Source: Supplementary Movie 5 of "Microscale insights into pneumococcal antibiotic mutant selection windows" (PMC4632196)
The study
The authors expose the bacterium Streptococcus pneumoniae to antibiotics at concentrations around those that inhibit wild-type cells, and follow growth, gene expression activity and single-cell behaviour.

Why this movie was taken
It follows single cells with and without cephalexin (LEX), an antibiotic that inhibits cell wall synthesis. Phase contrast only, no fluorescent marker. Four panels: top left, strain D-PEP22 (called wild type here) on 0.83 µg/ml cephalexin; bottom left, D-PEP22 without antibiotic (Control); top right, "HRP" cells on 0.83 µg/ml cephalexin; bottom right, HRP cells without antibiotic. HRP ("heteroresistance phenotype") is the authors' label for D-PEP22 cultures grown from colonies picked on cephalexin plates and then kept in a low dose of the drug. Cells sit on a semi-solid polyacrylamide slide with growth medium at 37 °C. One image every 10 min; the printed clock (h:min since the start of cultivation) runs from 01:00 to 21:00. Scale bar 5 µm.

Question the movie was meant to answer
How do individual cells of the two kinds of culture behave over time with and without cephalexin?

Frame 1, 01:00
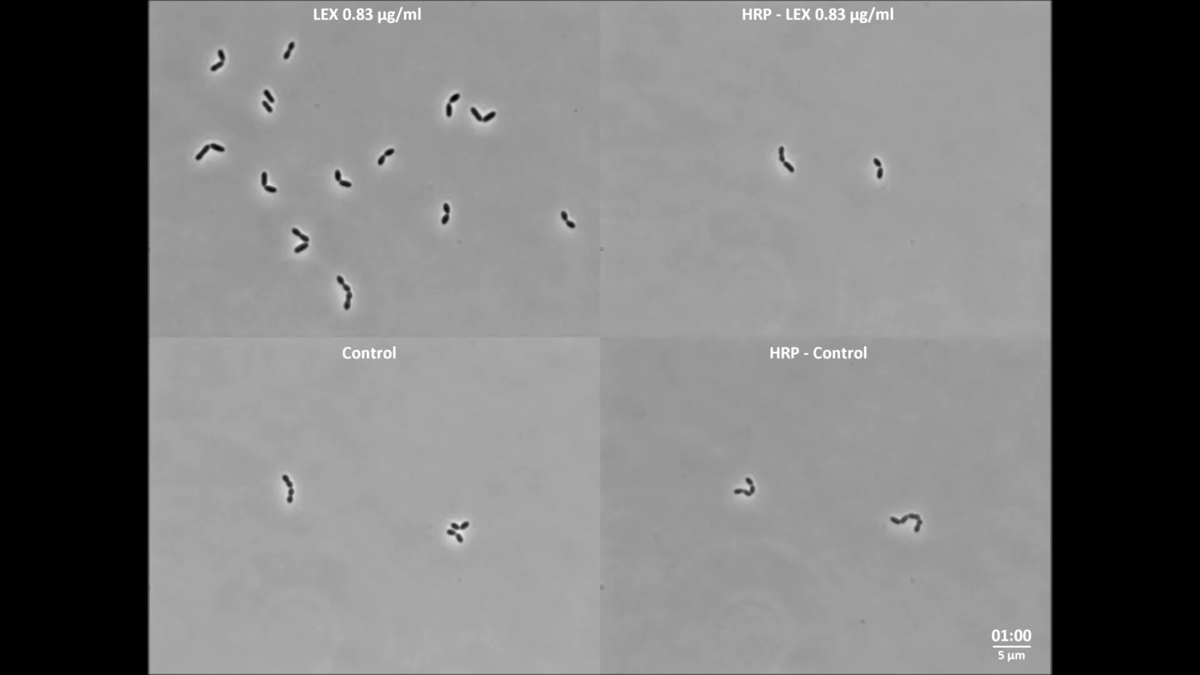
Each dark body is a living pneumococcus, an oval coccus whose dense cytoplasm gives the phase contrast. From other work, this species builds its peptidoglycan at midcell: peripheral synthesis lengthens the cell while septal synthesis divides it, and daughters often stay joined as pairs or short chains. Penicillin-binding proteins (PBPs) cross-link the new wall. Cephalexin, a β-lactam, acylates some of them, so growth continues with faulty wall construction. Cells may then deform, stall or lyse, with the autolysin LytA often contributing to lysis in pneumococci.

The experiment asks whether cells at a near-inhibitory dose share one fate or diverge, and whether HRP cells, descended from survivors on cephalexin, tolerate the drug better and pay a growth cost without it.

At 1 h, all four populations are intact and uniformly dark, with no ghosts. Drug-treated wild-type cells are mostly well-spaced pairs, and some are rather long and rod-like; this could be early division delay, but one frame cannot separate that from normal pre-division length. HRP cells on drug form two small groups, while both controls hold groups of about three to five cells with visible constrictions, consistent with active division. Starting numbers differ between panels, so growth must be judged per founder, not by total cells.

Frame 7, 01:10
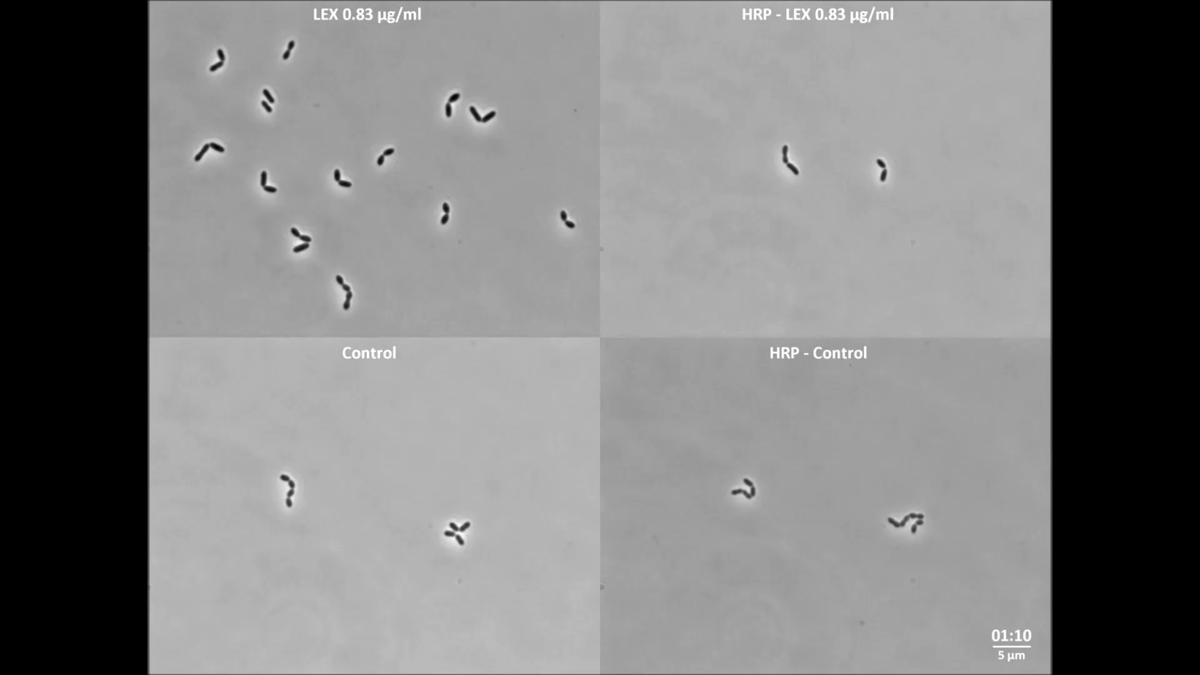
Drug-free cells are lengthening and separating their daughters within ten minutes. In the wild-type control, the cells of the four-cell chain grow slightly longer, the constrictions between them deepen and the end cell swings outward. The four clustered cells also lengthen and spread apart. In the HRP control, the larger chain folds sharply at one end and its cells become easier to tell apart. This fits midcell wall synthesis finishing septa while hydrolases split the shared wall, probably leaving neighbours joined at a small hinge that growth pressure can bend.

Wild-type cells on cephalexin change much less: most pairs keep nearly the same length and angle, though the four-cell chain shows a slightly clearer constriction near one end. The drug may already be slowing wall assembly, but lag after transfer to the slide is equally possible over one interval. HRP cells on drug bend a little and perhaps lengthen; their shared displacement is stage drift. No cell has lysed, so neither tolerance nor a growth cost can be judged yet.

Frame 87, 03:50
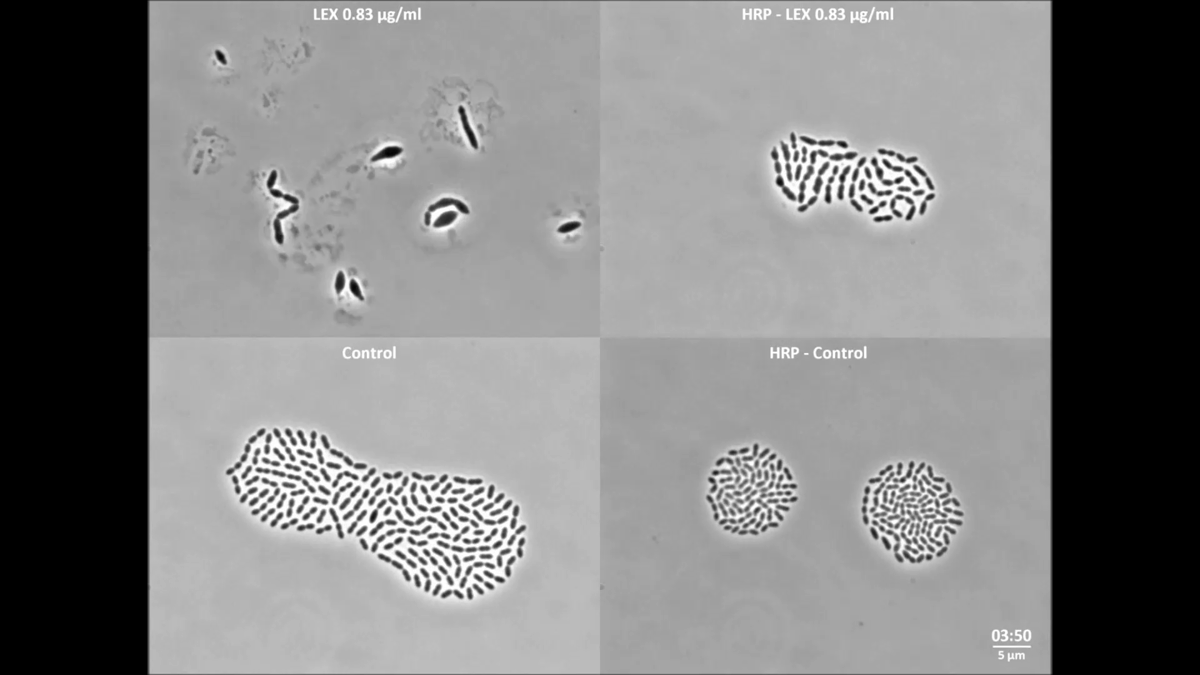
Cephalexin lets wild-type cells keep growing while disrupting division, and neighbouring cells then take different fates. They first lengthen into rods or swell into lemon and spindle shapes, so the early quiet was not lasting growth arrest. Lysis begins at about 02:50 and spreads unevenly; by 03:50 most of the original groups are lost or reduced, leaving pale debris. From about 02:50, however, one rod in a three-cell group builds constrictions and becomes a chain while its rod-shaped neighbours lyse. In one pair, a cell constricts from about 03:10 while its sister swells into a smooth spindle. In other work, pneumococci with inactive PBP2x elongate without closing septa (PMC6386697), and penicillin frees LytA to cut the wall (PMC6456293). Septal closure is therefore probably failing in the spindles and rods, and weakened wall then yields to turgor.

HRP cells on the same dose divide normally enough to turn about five founders into two merging microcolonies of some 60 cells, without visible lysis. From 02:00 to 03:50 their colony area doubles about every 31 min, close to drug-free wild type (about 29 min). Drug-free HRP cells are smaller and their colonies double more slowly, about every 38 min. That hints at a growth cost beyond lag or founder number, although each panel holds only two colonies.

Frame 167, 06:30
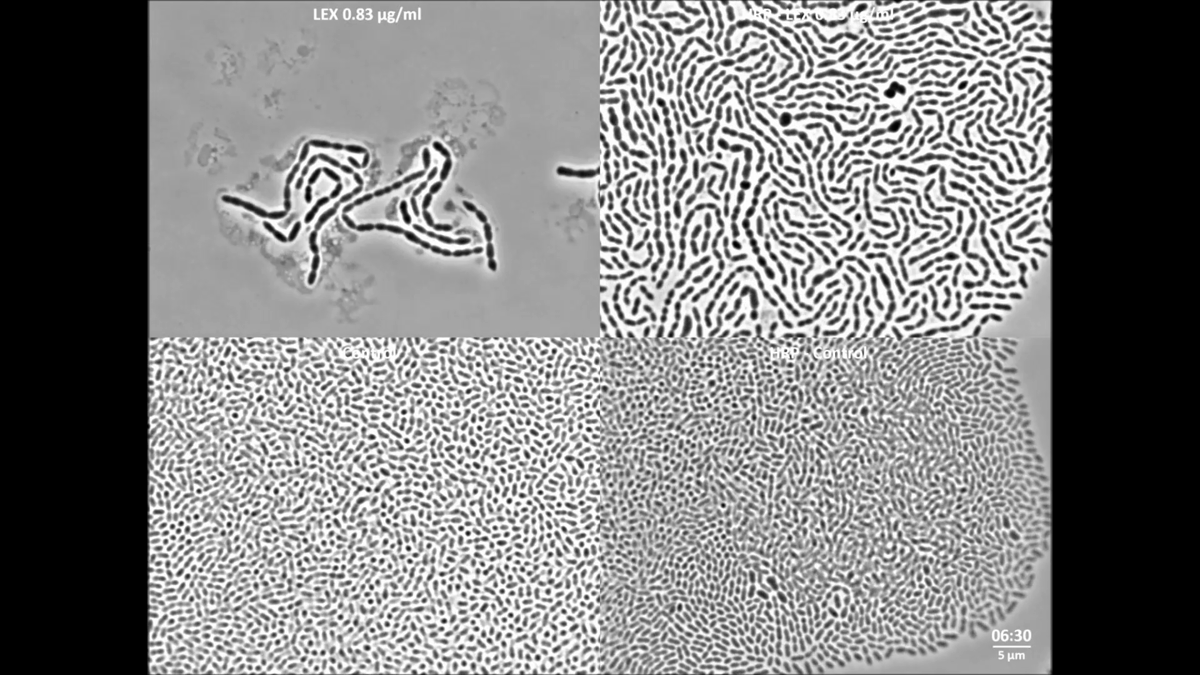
Cephalexin now splits the wild-type population into two fates. The unconstricted spindles and rods have all lysed by about 04:50, one first turning into a pale sphere, while two lineages that still form constrictions grow into long, bent chains. The spindle sister of one chain founder lyses at about 04:00. Opposite fates within one pair fit chance differences in septal PBP activity better than a variant both cells inherited, although a change at their last division is not excluded. The chains also lose cells, and fresh debris lies beside them at 06:30. Survivors therefore probably complete enough septal wall to withstand turgor, but separate their daughters poorly. A third group of chains enters at the field's edge from about 05:10.

HRP cells on drug spread as longer, thicker cells in chains, with a few swollen dark ones from about 05:00. They also lose members: a pale ghost lies at the colony margin from about 04:20, and others appear inside by about 05:10. Colonies from outside join them from about 05:20, so not all of the spread is local growth. Drug-free HRP cells stay short and tightly packed. Both HRP colonies expand about fourfold from 03:50 to 05:10, although likely layering hides some control growth, so a growth cost remains unproven. Wild-type controls, also joined by a neighbouring colony, fill their field by about 05:40.

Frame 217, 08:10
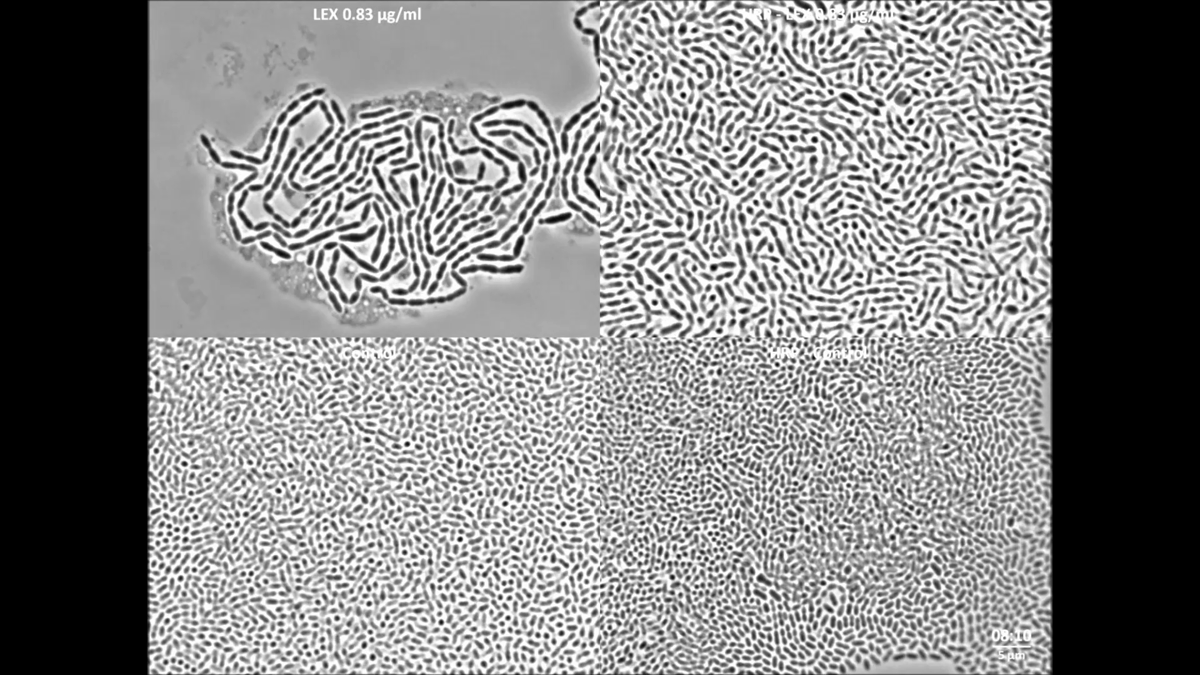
The wild-type survivors on cephalexin now grow much faster than they die. The two lineages in the field have met, their chains lengthen and bend under their own growth, and their dark cell area rises about 2.6-fold in 100 min. This is a net doubling time of about 70 min, more than twice that of the early drug-free colonies, so survivors still pay for growing on the drug, through slower growth, continued losses or both. The third group, at the field's edge, expands too and touches them by about 08:00. Some chain members still lyse, leaving ghosts inside the loops and probably new free ends, so even related cells differ in fate. Tolerance is therefore partial, perhaps because each cell's septal PBP activity sits close to the minimum needed; falling drug activity remains possible.

HRP cells on drug complete their layer by about 07:00. Their few large swollen cells fade into ghosts, adding to the earlier scattered losses, so HRP lowers the risk of death without abolishing it.

Drug-free wild-type cells barely move after about 06:40, and the HRP control comes to rest by about 07:00, leaving a small gap at its margin. Local nutrient depletion or acidification probably halts them, although hidden layering could mask some growth.

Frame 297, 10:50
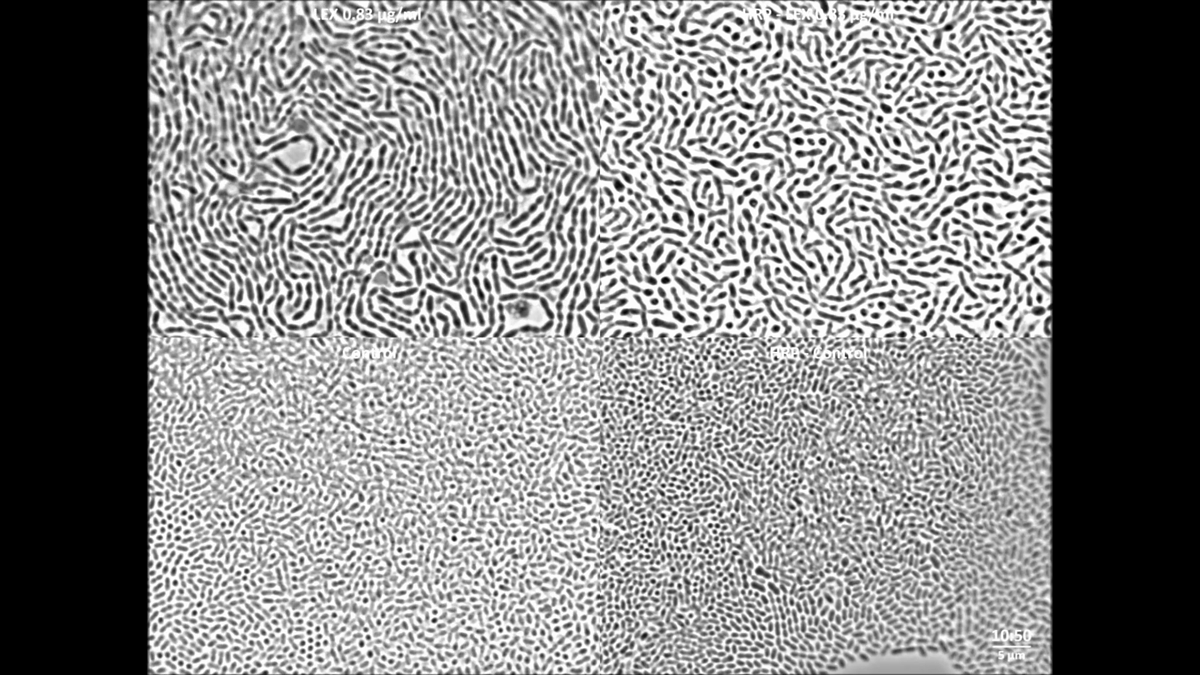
The surviving wild-type lineages outgrow the remaining death on cephalexin. Chains cover about 40% of the field at 08:10, nearly three quarters by 09:00 and over 90% by about 09:40. Some of this comes from outside: besides the group already merging at one edge, another enters at the opposite edge from about 08:40 and joins the mass. Survivors in several places make a single rare mutation less likely, though the ancestry of the incoming chains is unseen. Crowded chains fold into parallel bundles, while isolated cells still lyse and leave ghosts in the loops.

Later, many wild-type cells look shorter and more clearly constricted. Septation is probably catching up with elongation, because cephalexin activity is falling or growth is slowing in the crowd.

HRP cells on drug, already confluent, keep shifting at first and are nearly still by about 09:20, more than two hours after the HRP control came to rest. Many now look shorter or rounded, though some rounded ones may be upright. A few swollen cells and ghosts remain. Both drug-free populations stay nearly stationary, and the HRP control never closes its gap, supporting growth arrest despite blurring from possible layering.

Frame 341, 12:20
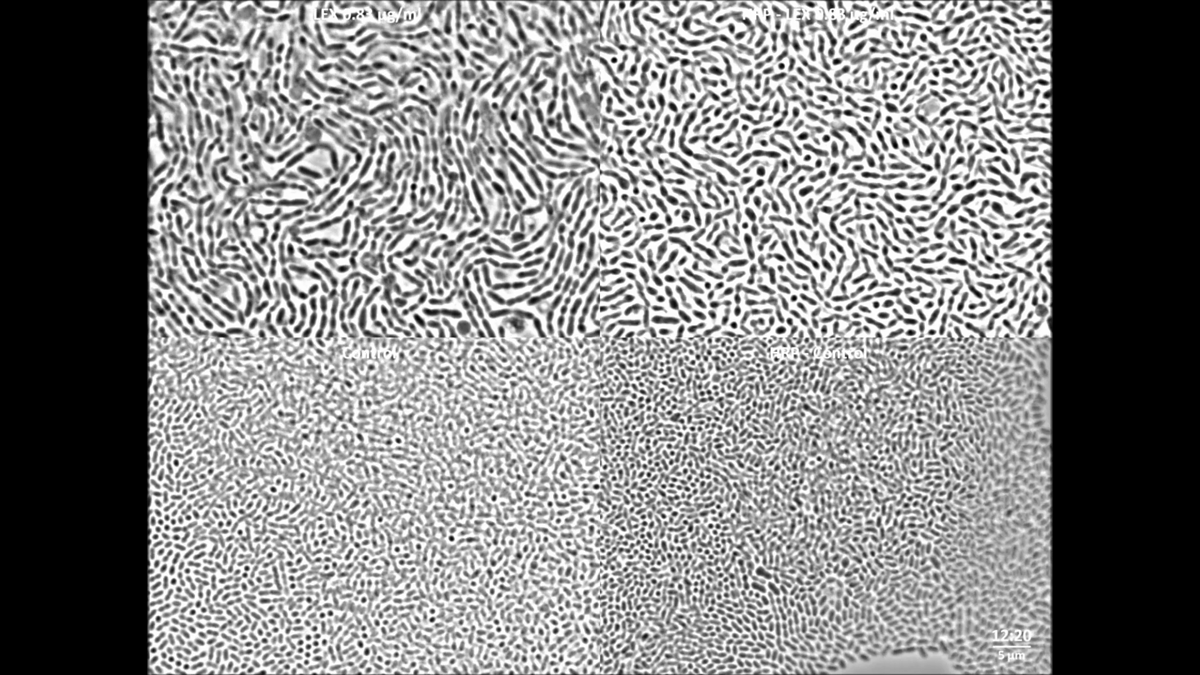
Wild-type cells on cephalexin keep losing members inside the crowded colony as its movement dies down. The neat parallel bundles loosen into short, differently oriented segments, while grey, rounded bodies accumulate among the chains and some gaps widen. One long rod near the lower edge turns into a grey sphere within ten minutes, at about 11:10, and is still there at 12:20, so failing cells can persist as swollen, low-density bodies rather than vanish at once. Its wall has probably lost its shape-holding strength and its contents have thinned. Many remaining cells look thick, and some are still long rods, which weakens my earlier suggestion that septation is catching up as cephalexin fades. Crowding alone is an unlikely cause, since the equally crowded controls show no comparable swelling or ghosts, though delayed autolysis could contribute.

HRP cells on drug shift only slightly, with an occasional swollen cell or ghost, so losses stay fewer. Drug-free cells remain essentially stationary and the HRP gap stays open, consistent with continued growth arrest.

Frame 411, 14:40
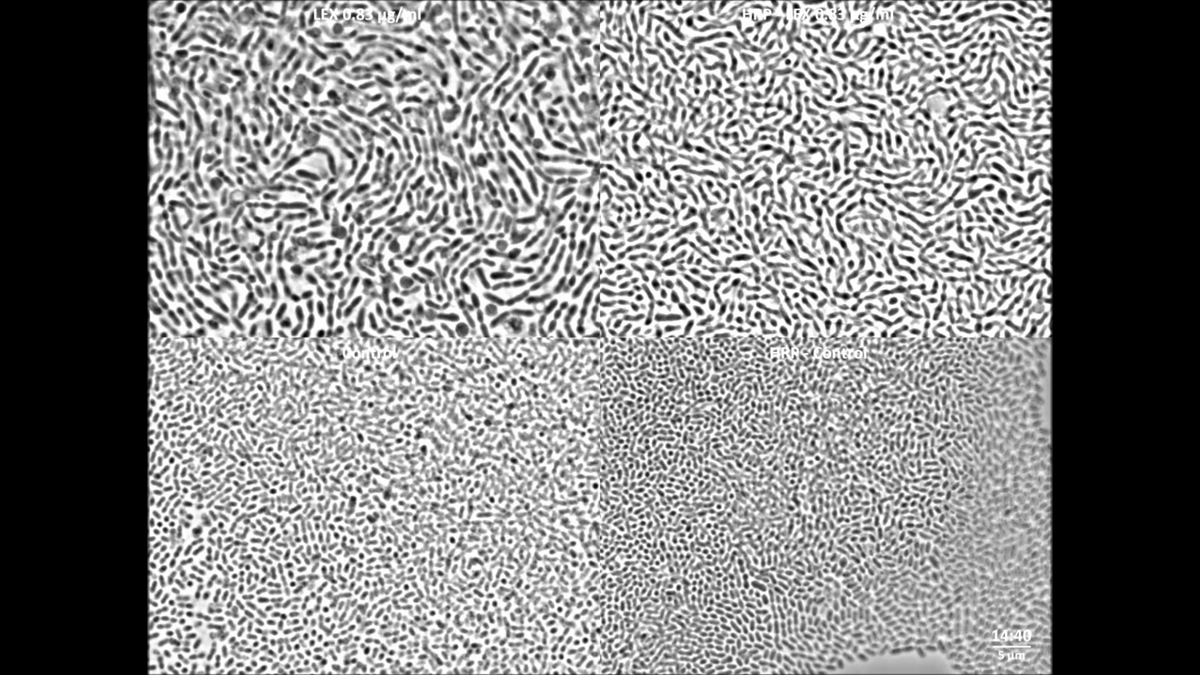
Wild-type cells on cephalexin increasingly fail by rounding up rather than bursting outright. Scattered chain members become smooth grey spheres, clearly more numerous from about 13:30, and most persist to 14:40; the sphere near the lower edge has now lasted over three hours. They resemble spheroplasts, whose membrane still encloses some contents after the wall has lost its shape-holding strength. The crowded, probably depleted medium may slow growth and final lysis, but that is a guess. Neighbouring rods stay dark and barely move, so the population is probably no longer expanding much.

HRP cells on drug shift slightly into wavy files and show few spheres, with one pale ghost persisting.

The wild-type control, intact until now, opens small bright gaps between its cells near the end of the interval, suggesting local cell loss. In other work, stationary pneumococci autolyse through LytA, so autolysis becomes a stronger possible contributor on drug too, although the rounding there began earlier. The HRP control stays packed and essentially unchanged.

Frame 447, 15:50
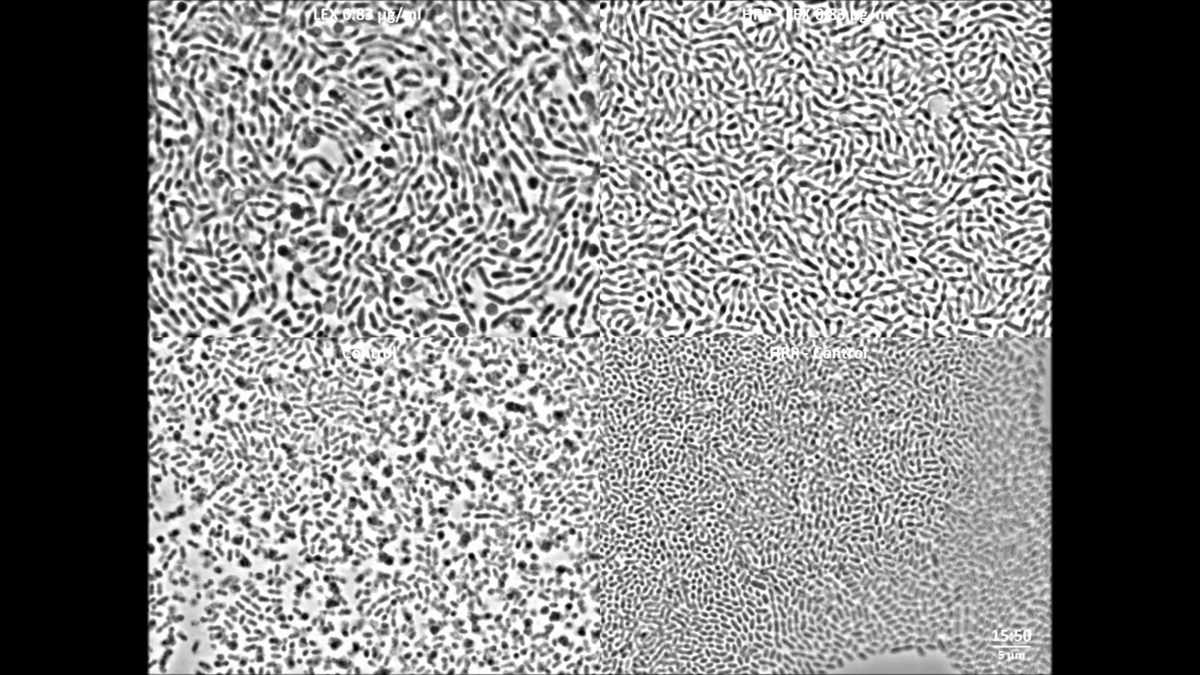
The drug-free wild-type population now breaks down on a large scale. Breakdown starts in separate patches on different sides of the field, which widen and join, leaving a band of intact ovals between them until about 15:50. Within the patches, cells round up and join into dark, many-lobed clumps larger than any single cell, while bright gaps open around them. Some gaps therefore reflect cells drawing together and some probably loss of cells. Cephalexin is absent here, so starvation or acidification is the likely trigger: in other work, prolonged stationary phase shifts teichoic acids to the wall and gives the autolysin LytA access to it (PMC6456293). These cells came to rest nearly eight hours before the first gaps. The patchy start could mean that local conditions differ or that breakdown products affect neighbours; the frames cannot separate these.

Wild-type cells on cephalexin also lose neighbours: gaps widen, and more cells become rounded, some dark and others pale. Late autolysis now probably adds to the drug damage.

HRP cells stay packed with and without drug. The HRP control came to rest only about 20 to 30 min after the wild type, so a lower autolytic tendency is plausible, perhaps contributing to drug tolerance; simple delay remains possible.

